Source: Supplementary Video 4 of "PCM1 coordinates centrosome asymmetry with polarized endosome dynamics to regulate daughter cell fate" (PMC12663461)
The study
The authors film radial glia progenitors (RGPs), the neural stem cells of the embryonic zebrafish forebrain, as they divide in living embryos. They test what the pericentriolar protein Pcm1 does in these divisions, using morpholino (MO) knockdown, knockout and rescue.

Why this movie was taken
It is the control of a set of four (control MO, pcm1 MO, pcm1 knockout, pcm1 MO plus pcm1 mRNA). It shows a mitotic RGP in the forebrain of a control MO embryo at about 24 hours post fertilization. Blue is Myr-TdTomato, marking cell membranes; green is centrin-GFP, marking centrosomes; magenta is internalized Notch ligand Delta D (Dld), labelled with an Atto647N-coupled antibody and marking Dld-containing endosomes. Single panel, basal up and posterior to the right. Each frame is a maximum projection of 8 confocal planes 1 µm apart; stated interval 30 s. The movie opens with a title card, and the printed clock ends at 20 min. Scale bar 5 µm.

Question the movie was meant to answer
Where are the Dld endosomes in a control RGP over the course of division, and how are they distributed between the two daughter cells?

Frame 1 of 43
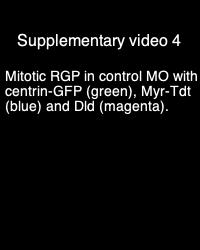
Radial glia progenitors are the neural stem cells of the embryonic forebrain, elongated epithelial cells that span from the ventricle to the basal surface. They typically round up to divide at the ventricular (apical) side. Two centrosomes, marked here by centrin-GFP, organize the spindle poles, and Myr-TdTomato outlines the membrane that will furrow between the daughters.

The cell also carries signaling cargo. The Notch ligand Delta D reaches the surface, is endocytosed, and takes its bound antibody into endosomes, so the Dld signal reports internalized ligand rather than all Delta D. In other work on zebrafish progenitors, these endosomes move along microtubules by dynein and other motors and can go unequally to the two daughters, biasing one toward Notch-high self-renewal and the other toward differentiation. Pcm1 scaffolds the satellites around centrosomes, so it could plausibly link endosome traffic to the spindle poles. This control cell, with Pcm1 intact, sets the baseline: do Dld endosomes gather near one centrosome, both, or the midzone, and which daughter receives them?

The opening frame is only a title card identifying a mitotic control cell, so no cell is visible yet, and its mitotic stage, spindle orientation and endosome positions remain unknown.

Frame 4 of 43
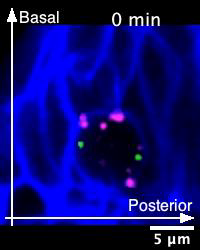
The progenitor is already in mitosis. It has rounded up near the apical side, among neighbours that stay elongated, and its two centrosomes sit at opposite anterior and posterior sides, roughly 6 to 7 µm apart. This places the spindle axis nearly parallel to the ventricular surface, with the posterior pole slightly more apical. Myr-TdTomato shows no furrow, so the cell is probably in prometaphase or metaphase, though without a DNA marker the exact stage is uncertain.

Dld endosomes have not gathered at either pole. Most of the bright ones lie along the basal periphery, some toward the anterior, and another sits on the apical-posterior side; only faint puncta lie near the posterior centrosome. The chromosomes and spindle probably crowd larger endosomes out of the cell centre, or the endosomes may not yet be engaged by minus-end-directed transport. With signal on both sides of the future division plane, no daughter is yet favoured.

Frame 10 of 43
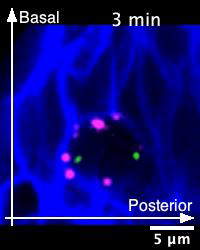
The progenitor is holding its spindle at a fixed length while turning it, as expected of metaphase. The centrosomes stay about 6.6 µm apart, but the anterior one shifts apically, so the axis tilts by roughly 15° and now lies almost parallel to the ventricular surface. Cortical dynein pulling on astral microtubules probably drives this rocking. Myr-TdTomato still shows no furrow.

The Dld endosomes remain mobile and mostly peripheral, although a faint punctum flickers between the poles from about 1 min, so the spindle region is not closed to small endosomes. The distribution has begun to lean anteriorly. The large basal and apical endosomes now sit slightly anterior to the spindle midpoint, and a bright endosome turns up beside the anterior centrosome at about 2 min, soon joined by a second; the posterior pole has only faint puncta. Minus-end-directed transport along astral microtubules could bring that pair there. However, they lie on the Myr-TdTomato border, 1.4 to 2 µm outside the centrosome, so a neighbour may own them, and they make up about half of the visible Dld signal. Positions change too much over 30 s to trace every endosome's origin.

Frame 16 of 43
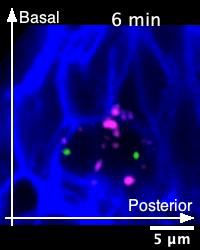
The progenitor is probably entering anaphase. From about 4 min its centrosomes move apart, from roughly 6.6 to 7.9 µm by 6 min, mainly because the anterior pole moves outward as the cell body lengthens with it. Astral pulling on the poles and sliding of antiparallel microtubules between them could both drive this, though no DNA marker confirms chromosome separation. Myr-TdTomato shows no clear furrow yet.

The anterior lean gives way to a posterior one as the spindle starts to lengthen. The two endosomes beside the anterior pole are gone by about 5 min, another touches that centrosome only briefly, and the large basal endosome now lies posterior to the spindle midpoint. The interpolar space fills further: where single faint Dld puncta flickered in metaphase, two or more persist from about 5 min. By 6 min a chain of endosomes reaches inward from the basal cortex near the equator, while another moves inward from the apical side. Probably the forming central spindle offers tracks through space the chromosomes are vacating. Most bright signal now lies at or slightly posterior to the spindle midpoint, with a large endosome on the apical-posterior side, but no daughter has yet inherited it. Some of the most basal puncta may belong to neighbours.

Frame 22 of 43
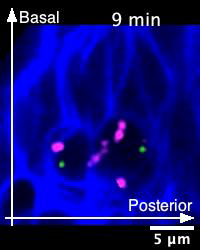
The progenitor is completing anaphase and dividing. Its centrosomes separate further, from about 7.9 to 9.3 µm, while the anterior pole drops apically and tilts the axis by about 13°. Myr-TdTomato shows the equator still about 4.7 µm wide just before 7 min, then pinching from the basal and apical sides to about 2 µm by 7.5 min and closing into a partition by 8.5 to 9 min. Actomyosin has probably constricted the equator over roughly two minutes. The partition lies slightly nearer the anterior pole. Abscission can't be judged here.

The furrow closes on a Dld distribution that already leans posterior, so the posterior daughter is ahead. The basal cluster moves inward and settles on its side, which makes it likely that much of this signal belonged to the dividing cell. The endosome that came in from the apical side sits at the furrow's apical tip until about 7.5 min, then lies just posterior to the partition. By 9 min it forms the partition end of a fainter chain that reaches toward the basal cluster, probably along central-spindle microtubules. The large apical endosome also lies on the posterior side, at the membrane.

Bright endosomes gather beside the anterior centrosome from about 7 min, but by 9 min the remaining one sits about 2 µm basal to it. They lie in the membrane-rich border, so a neighbour may own them. Counting them, the posterior half holds about 60% of the signal; without them, about 80% or more.

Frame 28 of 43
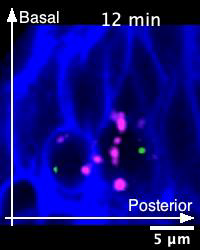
The two daughters are now separating as distinct cells, and the posterior one keeps most of the internalized Delta D. Myr-TdTomato outlines a rounded anterior daughter with a border against its larger-looking sister that keeps brightening to 12 min, while the centrosomes drift only slightly farther apart, to about 10 µm.

The Dld chain seen at 9 min splits. Its posterior part draws back and compacts into a column in the posterior daughter, still about 3 µm from the centrosome; the re-forming nucleus may hold it on the division-plane side. The end nearest the partition becomes a bright endosome that lies just posterior to it at 10 min, overlaps it about 30 s later, and sits nearly 1 µm beyond it at the anterior daughter's inner edge by 11 to 12 min, with another on the border at 12 min. Late passage through a still-open bridge could explain this, but projection can't exclude overlap or a midbody-associated endosome.

The bright anterior endosome is reduced to small puncta by about 9.5 min, flares once at 10 min, and one punctum touches that centrosome only briefly. Endosomes within the two outlines stay roughly three-quarters or more on the posterior side, so the bias holds rather than grows, and it looks incomplete.

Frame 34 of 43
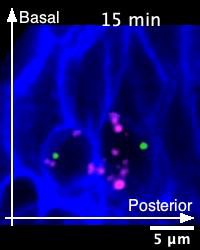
Both daughters have stopped separating and are probably settling into early interphase, with most internalized Delta D still in the posterior one. The centrosomes stay about 10 µm apart. The anterior one climbs basally by roughly 1.5 µm, perhaps as microtubules reorganize around the new nucleus, while that daughter stays round.

In the posterior daughter, the compact column loosens: its middle puncta dim and spread, leaving a basal cluster and the large apical endosome, which barely moves. The Dld signal still lies on the division-plane side, away from the centrosome, so pericentrosomal capture doesn't explain its retention here. A further group appears at the posterior-apical edge around 14 min and is gone by the end, so it may be a neighbour's.

The anterior daughter's share remains small and unsettled. Endosomes brighten beside its centrosome at 13 min, then dwindle to faint puncta, one of which overlaps it briefly just before 15 min. The inner-edge endosome stays about 1 µm on the anterior side of the partition until 14 min, then lies back in the membrane-rich border beside its partner by 15 min. This weakens the case for transfer and leaves the ownership of both uncertain.

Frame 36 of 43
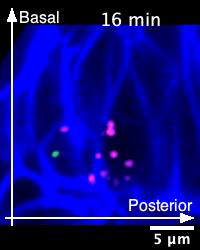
Both daughters are probably still in early interphase, and the posterior one still holds most of the visible internalized Delta D, so the unequal inheritance set at cytokinesis persists about 7 min after the furrow closed. Its basal endosomes stay on the division-plane side and a mid-cell endosome barely moves, which argues against wholesale recruitment toward the centrosome.

In the anterior daughter, a small endosome meets the centrosome just before 16 min, as in the earlier brief contacts, perhaps at the end of a short dynein-driven run. It is not visible there 30 s later, but the imaged tissue has shifted by then, so how long the contact lasted can't be judged.

The posterior centrosome and the large apical endosome then vanish together in one 30 s step, while Myr-TdTomato outlines change across neighbouring cells and the anterior daughter suddenly looks narrower. Tissue movement out of the imaged planes explains this better than centrosome loss, ligand degradation or cell reshaping, so the posterior share is probably now underestimated. Endosomes remain at the border between the daughters, their ownership unresolved.

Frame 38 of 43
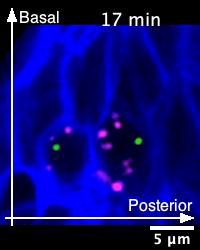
Both daughters are probably still in early interphase, and the posterior one still holds most of the internalized Delta D. Its centrosome and the large apical endosome reappear together by the next time point, near 17 min, as the anterior daughter regains its rounded outline. This supports a brief tissue shift out of the imaged planes rather than real loss. The posterior centrosome returns about 1.4 µm from where it was last seen, more basal, and the centrosomes are now about 9.4 µm apart, so either it moved or the cell came back slightly tilted.

In the posterior daughter, the basal cluster separates into several puncta, and the endosomes lie around a dark interior that is probably occupied by the new nucleus. They stay mainly on the division-plane and apical sides, none within about 2.5 µm of the centrosome. A mid-cell punctum now sits on the posterior side of the partition, but the shift leaves it unclear whether it is the earlier border one; an elongated apical one still overlaps the border.

The anterior daughter shows about three smaller puncta along its edge. One lies roughly 1 µm from its centrosome, then dims, so stable capture remains unsupported. Its share looks small but not zero, though neighbours could own edge puncta.

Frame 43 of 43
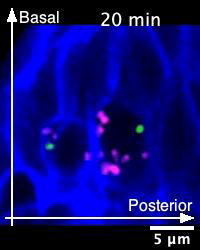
The daughters end the recording with the unequal inheritance intact: about 11 min after the partition formed, the posterior one holds most of the internalized Delta D, in its largest and brightest endosomes.

In that daughter, Dld endosomes line the partition side by 18 min, then gather into a basal and an apical cluster, while smaller puncta form a transient row across the apical cytoplasm. The nucleus probably confines them to a thin cytoplasmic rim, where they may move on microtubules. None ends within about 3 µm of the centrosome, so its larger share isn't pericentrosomal. A bright endosome at the posterior-apical edge is gone by 19 min and may be a neighbour's.

In the anterior daughter, two small puncta come within 1.3 to 1.8 µm of the centrosome, consistent with dynein transport but not capture. Another appears at its inner edge at 19 min; transfer or a focal shift could explain it.

This one control division shows biased, incomplete segregation; daughter fate and Pcm1's role require the other movies.

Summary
A dividing radial glia progenitor shares internalized Delta D between its daughters along with its spindle poles and cytoplasm. From 0 to 4 min it held a spindle of about 6.6 µm nearly parallel to the ventricular surface, probably in metaphase, with Dld endosomes mostly at the periphery and only faint puncta between the poles. A lean toward the anterior pole at 2 to 4 min, about half of it from endosomes on the cell border, had gone by about 5 min. From 4 to 9 min the centrosomes separated to about 9.3 µm, as expected in anaphase. The large basal endosome crossed to the posterior half, and brighter endosomes moved in between the poles, probably along central-spindle microtubules. Myr-TdTomato showed the furrow pinching in from 7 min and closing by 8.5 to 9 min, leaving most endosomes in the posterior daughter. Through 20 min that daughter kept the larger share, mainly on its division-plane, basal and apical sides, probably around a re-formed nucleus. The anterior daughter held a few smaller puncta, some briefly near its centrosome. A tissue shift near 16 min hid part of the posterior cell temporarily.

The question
Partly answered. In this control cell, Dld endosomes start mostly at the periphery (frames 4 and 10), move into the interpolar region in anaphase (about frames 13 to 22), and go mostly to the posterior daughter, where they remain (frames 28, 36 and 43). Within the two outlines, roughly 70 to 90% of the visible signal is on the posterior side from the time the partition forms. The direction of the bias is clear; its exact size is not. Endosomes at the shared border and anterior edge could belong to either daughter or to neighbours, because each frame projects 8 planes spaced 1 µm apart. Stable pericentrosomal gathering is not evident: contacts at the anterior centrosome are brief, and the posterior endosomes stay away from theirs. One cell cannot show how typical this is, which fate follows, or what Pcm1 does.

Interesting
1. The posterior bias appears as the spindle starts to lengthen, about two minutes before the furrow pinches in, so the furrow divides a distribution that is already unequal. In zebrafish spinal cord precursors, an asymmetric central spindle and the kinesin KIF16Ba bias Notch-carrying Sara endosomes [PMC11006876]; something similar may act here. Moderate confidence in the timing, since the large basal endosome lies near the spindle midpoint and small moves change its side. Test with mosaic membrane labelling, faster volumetric tracking, and acute perturbation of central-spindle microtubules or motors.

2. The daughter with more Dld keeps it away from its centrosome, while the other shows small puncta near its own. Retention may therefore differ from centrosome-directed transport, perhaps through nuclear exclusion or different endosome types. Moderate confidence in the positions, low in the cause. Test with nuclear, microtubule and Rab markers, and dynein inhibition after furrowing.

3. One bright endosome stays near the division plane: at the furrow tip at 7 min, just posterior to the partition at 10 min, about 1 µm on its anterior side from 11 to 14 min, and back on it by 15 to 16 min. A late-deciding endosome at the bridge could change the final shares. Low confidence, because tracking at 30 s steps in projection can link different endosomes. Test with a midbody marker and three-dimensional tracking through abscission.

